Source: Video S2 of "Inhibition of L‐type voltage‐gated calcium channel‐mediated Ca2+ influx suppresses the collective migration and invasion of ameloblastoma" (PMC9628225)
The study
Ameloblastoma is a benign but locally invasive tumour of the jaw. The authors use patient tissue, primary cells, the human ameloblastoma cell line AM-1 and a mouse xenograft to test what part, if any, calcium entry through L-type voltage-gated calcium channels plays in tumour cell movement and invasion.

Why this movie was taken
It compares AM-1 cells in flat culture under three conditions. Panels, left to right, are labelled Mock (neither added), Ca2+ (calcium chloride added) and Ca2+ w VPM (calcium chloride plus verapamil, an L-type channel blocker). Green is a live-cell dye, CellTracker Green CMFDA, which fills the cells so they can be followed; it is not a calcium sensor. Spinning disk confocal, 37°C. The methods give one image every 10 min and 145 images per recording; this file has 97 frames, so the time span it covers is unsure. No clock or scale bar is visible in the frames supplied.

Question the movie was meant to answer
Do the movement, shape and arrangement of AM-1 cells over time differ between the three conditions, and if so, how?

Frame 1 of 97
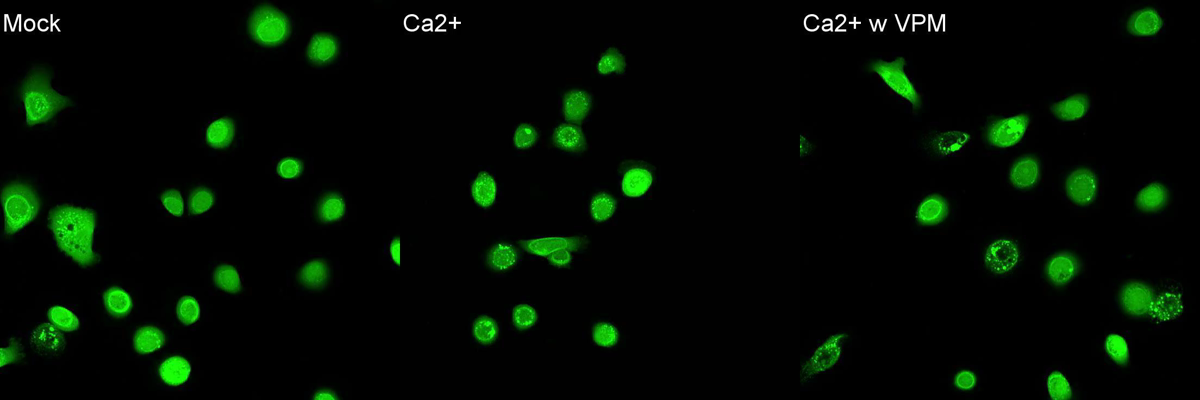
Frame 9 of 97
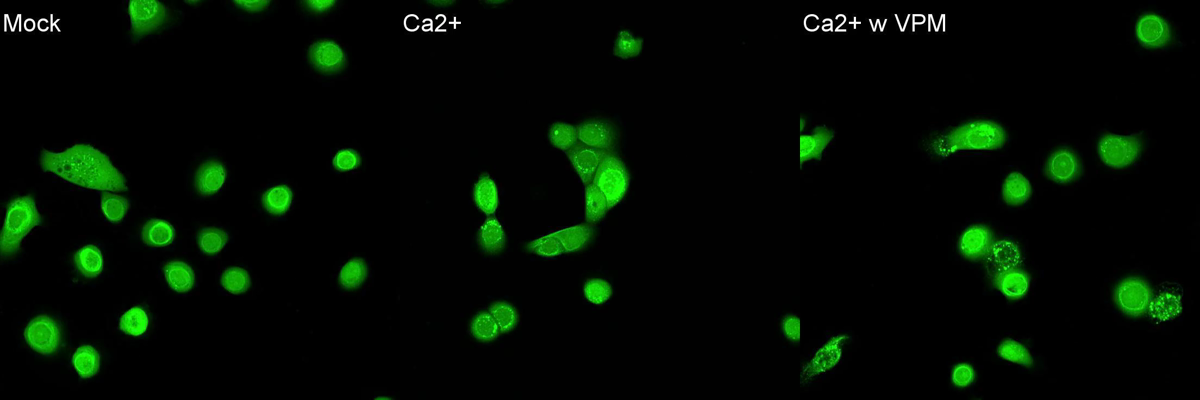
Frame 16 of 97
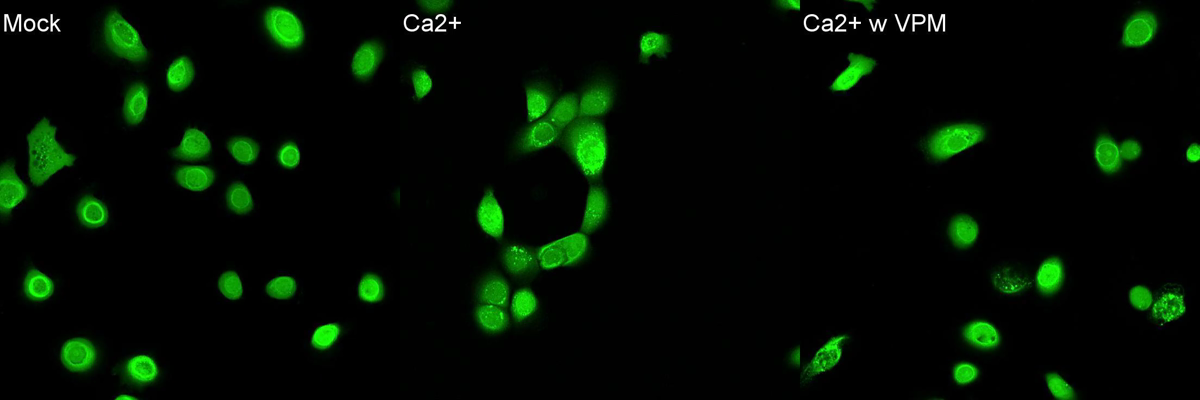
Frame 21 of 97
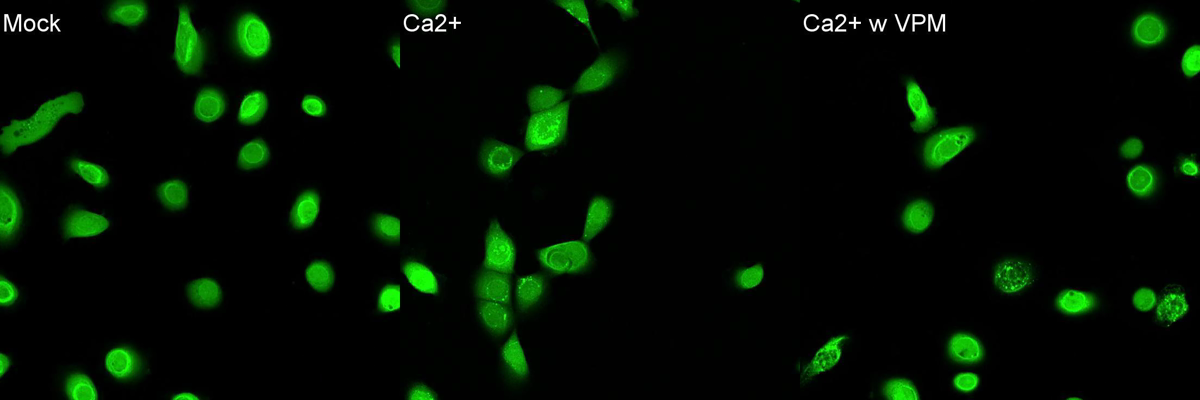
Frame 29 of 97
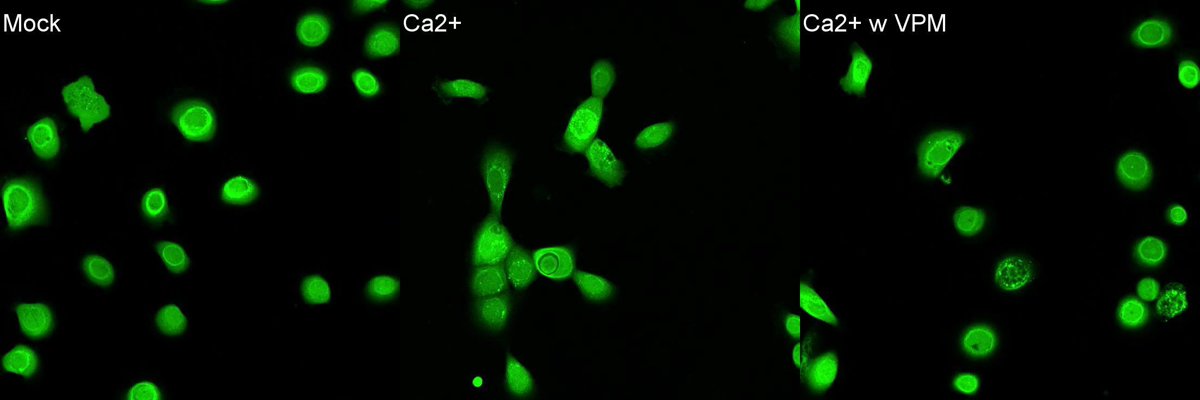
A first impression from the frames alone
Reversible cell-in-cell: a host crawls with a passenger, joins a file, and the passenger climbs out alive. Frames: a small cell indents its neighbour (1-16). It is then ringed by the host with a dark gap, and the host nucleus is bent (20-35). The host lets go of its neighbours, crosses the gap and joins a new file with the cell still inside. The inner cell protrudes at the lower pole (35-36) and stands outside by 39-40 with its own nuclear outline, while the host recovers. Known: entosis uses cadherin adhesion and actomyosin, and live release occurs in other cells. Inference: the adhesive, contractile state seen with added calcium may favour entry as well as grouping. The exit coincides with new pulling contacts on the host, so tension might help expel the passenger.

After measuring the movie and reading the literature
One tumour cell inside another climbs out
In one pair of calcium-treated ameloblastoma cells, a small cell sinks into its neighbour, looks ringed by it for roughly one and a half hours, then slips out of its rear end looking intact, an outcome already known from other tumour cell lines.

What cannot be tested here comes first: this is one pair of cells in a one-channel 2D movie, so closure of the cavity, the mechanism and any effect of calcium are all untested.

What is seen is clear. At frame 1 a small cell touches the flank of a tapered neighbour, each with its own nuclear outline. Over frames 1-9 it sinks in, and by frame 24 it is a round disc with a dark gap and a bright host rim round it. The ring, measured along 72 directions, is 0.35 complete at frame 17, 1.00 at 24 and 0.97 at 29, but it dips to 0.54 at 21 and 0.72 at 25 and falls to 0.39 at 30. Only 4 of the 11 frames from 19 to 29 reach 0.89. On ordinary seeds the score has medians of 0.21-0.28, yet it is not specific: corpses and vacuolated cells also score high. Identity therefore rests on following the pair frame by frame.

The host keeps its file contacts while carrying the passenger, drops them at about 30-32, is alone at 33-34, and meets a new file at 35. The passenger lies at the rear edge from frame 30, protrudes at 35-38, and is separate at 40. It can be followed, intact, to about 45. The reader's description of the event holds; the ringed period (about 23-29, roughly 1.5 h at the 15 min per frame suggested by Fig 3A) is shorter than stated.

The best explanation is a reversible, entosis-like cell-in-cell event (65%). A deep pocket that never sealed remains a serious rival (28%). Simple overlap is unlikely, because it should add light and not leave a gap. The suggested pull from the new junction is not supported, since the passenger reached the rear edge before that contact. No calcium link can be drawn: one event, few contacts in the other panels, and a Fig 3A row labelled Ca2+ + VPM that by eye is a turned copy of the movie's Mock panel at 4 of 4 times.

The paper does not report enclosed cells in the text read, Fig 3 or the supplement. Elsewhere the outcome is established: 4 of 13 inner cells exited in attached MCF7, a review cites 12-18% release, and calcium need for entosis is shown. Two searches found no ameloblastoma case. This is a well-resolved new case of a known kind.

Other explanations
1. Deep open pocket or wrap-around that never sealed (about 28%). For: flank entry, quick harmless exit, incomplete ring in most frames. Against: near-complete ring at f24, 26, 28 and 29 while the host changed shape. Only z data can decide.
2. One cell simply lying over or under the other (about 5%). Against: overlap should add signal, but there is a dark gap inside a brighter rim, and the host nucleus is bent.
3. Vacuole around the host's own nucleus, or a binucleate cell (about 2%). Against: two outlines at f1-6 and two separate cells at f40-45. Vacuolated Mock cells show patchy holes.
4. The pair may be sisters still joined after division; they touch at frame 1, so this is open. It concerns their origin and does not explain the ring.
5. Dying cell or debris. Against: the passenger keeps its brightness and nuclear outline to about f45.

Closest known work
Nearest: PMC5624876 (opened, passages read). In adherent MCF7, 9 of 13 inner cells were degraded and 4 of 13 exited the vacuole. Same: attached tumour epithelium, host protrusion round the invader, exit. Differs: MCF7/A431, staged by microscopy over hours.
PMC9102690 (opened, passages): review citing 12-18% release, with released cells normal and able to divide.
PMC10190626 (opened, passages): entosis falls from 35% to 1% without calcium, and calcium oscillations occur during escape. Differs: suspension culture, Orai1 and not L-type channels.
PMC5505699 (opened, passages): mitosis-driven entosis in attached epithelium; most inner cells die.
PMC6076230 and PMC10907354: not opened, search text only.
No ameloblastoma report in 2 searches, and none linking verapamil to entosis in 1; weak evidence of absence. What is left as new: the cell type, and a host that changes files with its passenger, n=1.

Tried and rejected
Automatic ring detector as an event counter: rejected, since corpses, vacuolated cells and clustered nuclei score high. VPM cell with an internal crescent (f62-92): a small inclusion without a second nuclear outline, not counted. Nested ring in a Ca2+ cluster (f84-94): unresolved. Comparing conditions: rejected, 1 event, few contacts in the other panels, and the label conflict. Area measurement: host merged with neighbours at f29-31, so not used. Splice or fade: rejected for f2-42; frame 97 is blank.

